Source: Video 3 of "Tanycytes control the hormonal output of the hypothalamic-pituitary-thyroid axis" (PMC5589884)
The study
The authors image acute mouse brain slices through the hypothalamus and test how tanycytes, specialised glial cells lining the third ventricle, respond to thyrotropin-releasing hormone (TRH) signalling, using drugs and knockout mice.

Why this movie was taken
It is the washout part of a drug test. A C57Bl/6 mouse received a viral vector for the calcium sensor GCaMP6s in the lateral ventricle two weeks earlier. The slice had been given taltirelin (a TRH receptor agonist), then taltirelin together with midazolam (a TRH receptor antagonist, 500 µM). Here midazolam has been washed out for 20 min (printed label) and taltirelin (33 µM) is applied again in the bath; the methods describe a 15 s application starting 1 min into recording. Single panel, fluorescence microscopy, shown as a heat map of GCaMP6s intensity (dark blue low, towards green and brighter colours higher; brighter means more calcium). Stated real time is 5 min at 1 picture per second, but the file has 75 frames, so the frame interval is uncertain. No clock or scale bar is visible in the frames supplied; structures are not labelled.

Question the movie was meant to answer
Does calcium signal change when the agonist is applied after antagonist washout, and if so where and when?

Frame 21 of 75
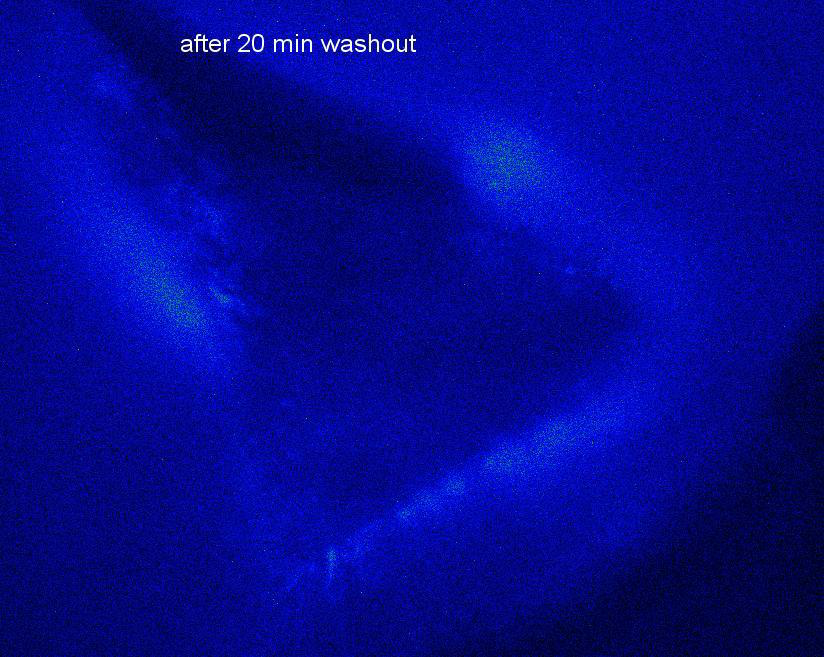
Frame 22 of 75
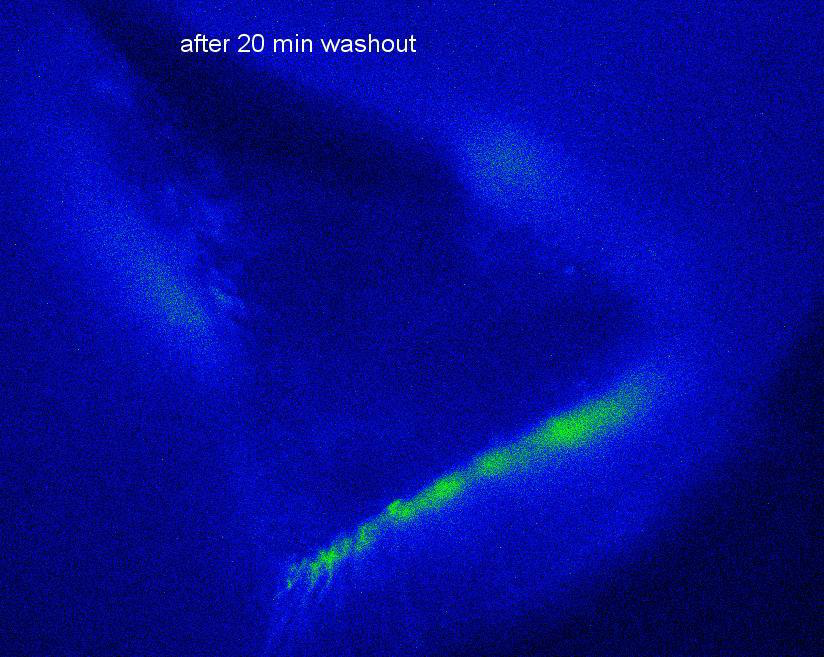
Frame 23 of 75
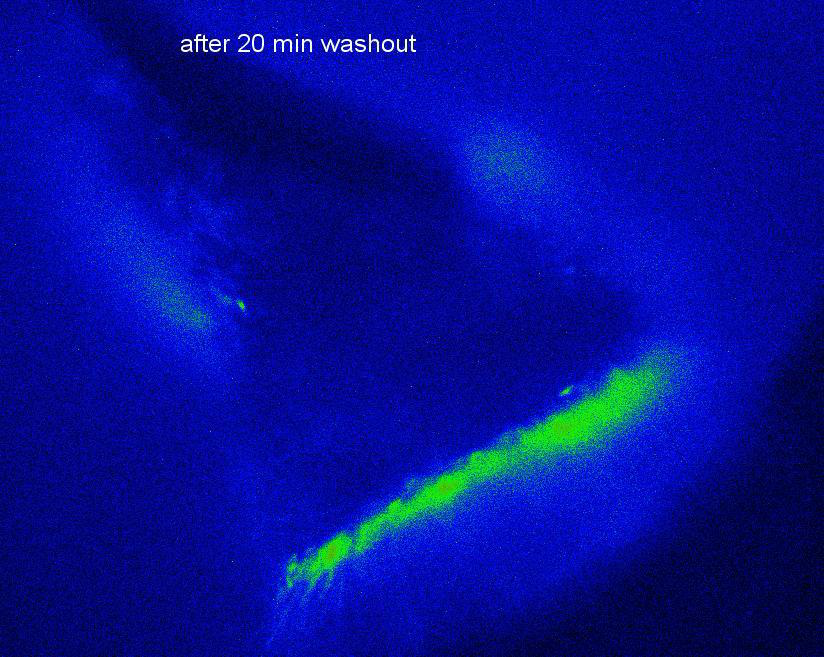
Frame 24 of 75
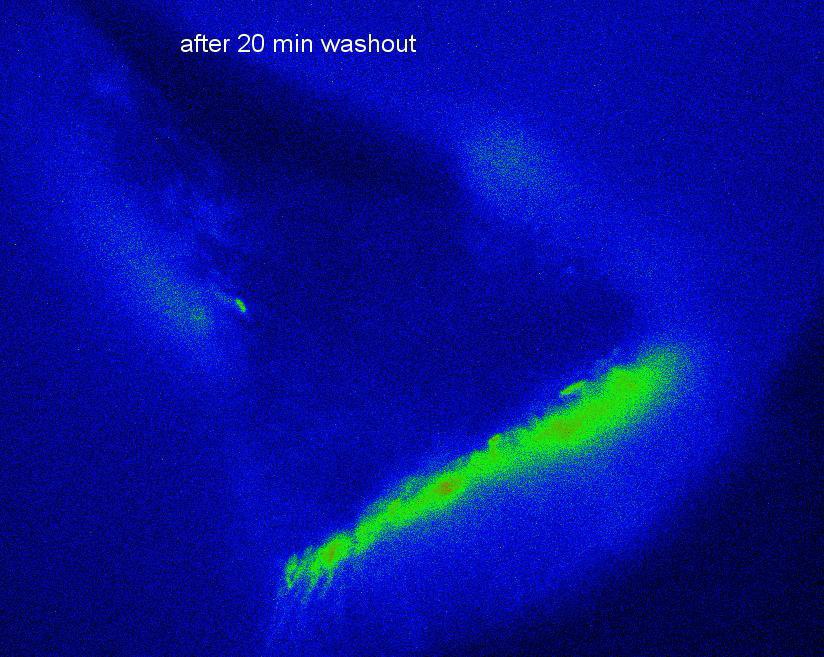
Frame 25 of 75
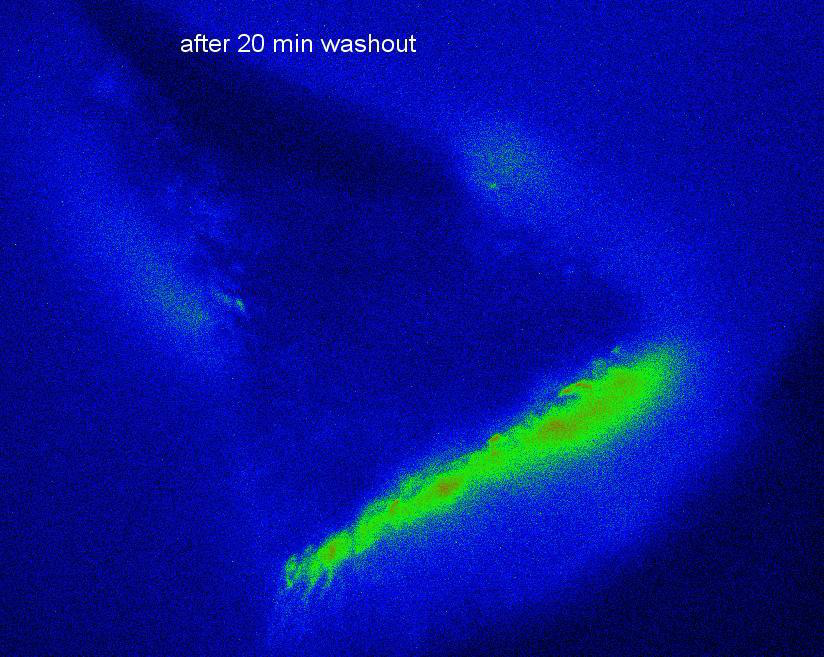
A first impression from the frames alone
The taltirelin response is confined to a sharply bounded stretch of tanycyte layer, although the sensor-bearing band continues onto the walls. Seen: the floor brightens strongly and almost together, but the rise stops within a short distance at both ends. The dim resting GCaMP6s band continues round the side-wall corner, yet does not join in. The patch behind the frayed wall brightens on its own at frames 70-72, so sensor there can still report calcium. Known: tanycyte subtypes differ along the ventricle. Inference: the boundary may mark a functional domain of TRH-receptive tanycytes, or a barrier to cell-to-cell spread, and not only missing sensor.

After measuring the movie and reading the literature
TRH-like drug mainly excites the ventricle floor
In one brain slice, a TRH-like drug strongly raised calcium in the glial cells of the third ventricle's floor and changed its walls very little, as the paper already reports and explains by the TRH receptor being found in floor cells and not in wall cells.

Taltirelin, a TRH mimic, raises calcium in tanycytes of the third ventricle's floor, and the strong rise stops near both corners with the walls. The first reader saw this correctly, and the paper was written to show it.

What cannot be tested here comes first: this slice has no ATP control and no receptor map, so the cause is taken from other slices. All three movies show one slice.

In Movie 3 the floor rises from about 52-62 to 92-159 display units. Half-maximum edges lie at 402 and 898 px along the lining, while resting signal continues past them. Movie 1, before midazolam, gives 406 and 902 px. Movie 2, with midazolam, keeps only a weak floor response. So the strong response is floor-confined in 2 of 2 movies without antagonist.

"Confined" needs two qualifications. Most wall change resembles stray light in lumen and tissue, but at equal distances of 45-120 px from the floor the right wall rises slightly more than either, in 2 of 2 movies, and not with midazolam. This is 2-5% of the floor rise; a weak beta1 response or blur would both do. Brief flashes also appear on the walls: 4 sites before, 12 during and 8 well after the response in Movies 1 and 3 together. These are too few to assign to the drug.

Of the proposed causes, a receptor-bearing domain is well supported. In the paper, wall cells answer ATP without a sharp taltirelin response (3 plotted ROIs). Trhr1 knockout removes the taltirelin response and leaves ATP. Trhr1 mRNA is found in beta- but not alpha-tanycytes. The text claims beta-tanycyte selectivity outright. A barrier to spread is unnecessary, since the floor lights nearly at once without a travelling front, though coupling through connexin 43 is known and was not tested. Missing sensor is unlikely but open in this slice.

What I did not find in print is a measured rim: both ends of the floor respond less and half-recover at about frames 32-37, against 40-42 in the middle, in 2 of 2 movies. Fig. 1d already shows the response fading before the corner, and Trhr is reported among genes graded along the ventricle (PMC11298547). Blur, a smaller peak or faster washout could also explain it. Aligning receptor mRNA with recovery time, cell by cell in several slices, would decide.

Verdict: observation confirmed with a small wall residue, explanation already reported, low interest.

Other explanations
Weak true response of low-wall (beta1) tanycytes in addition to the floor: about 25% likely, compatible with the main explanation. For: matched-distance excess in 2 of 2 movies, absent with midazolam. Against: it is only 2-5% of the floor rise, with blur and out-of-focus tissue able to produce it and to vanish with the floor signal.
Wall lacks working sensor: about 5%. For: no ATP test here; resting glow may partly be autofluorescence. Against: spontaneous wall flashes; ATP lights walls elsewhere.
Barrier to cell-to-cell spread: about 3%. For: tanycytes are coupled by connexin 43. Against: no travelling front at this frame rate. Coupling untested.
Uneven drug access: about 2%. Against: bath application, repeated edges, ATP reaches walls in other slices. Untested here.
Display, drift or saturation artefact: under 1%.

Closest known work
PMC5589884 (source, opened): nearest; same result and explanation. Left over: only the measured edge shape and recovery times.
PMC6603095 (opened in passages): Trhr enriched in beta2-tanycytes, which respond through TRH-R1; no boundary measured.
PMC11298547 (opened in passages): beta2-tanycytes sharply defined, other subtypes fuzzy, and Trhr among genes with gradual patterns along the ventricle shown by in situ hybridization; no calcium test in the passages read. This makes a graded rim expected.
PMC6275304 (opened in passages): connexin 43 coupling of tanycytes, including beta; the passages read do not test TRH.

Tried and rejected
My earlier statement that wall change is all stray light: narrowed after the matched-distance test showed a small wall excess. Wave spreading from one end and stopping: not seen at this frame rate. Boundary shifted by antagonist history: rejected, within 4 px. Brighter baseline in Movie 2 as higher calcium: not accepted, since dark corner, lumen and tissue are all about 1.4 times brighter, as a gain change would give. Drug-evoked wall flashes: undecided, too few and the detector is insensitive. Movie 4 not opened: 3D reconstruction.

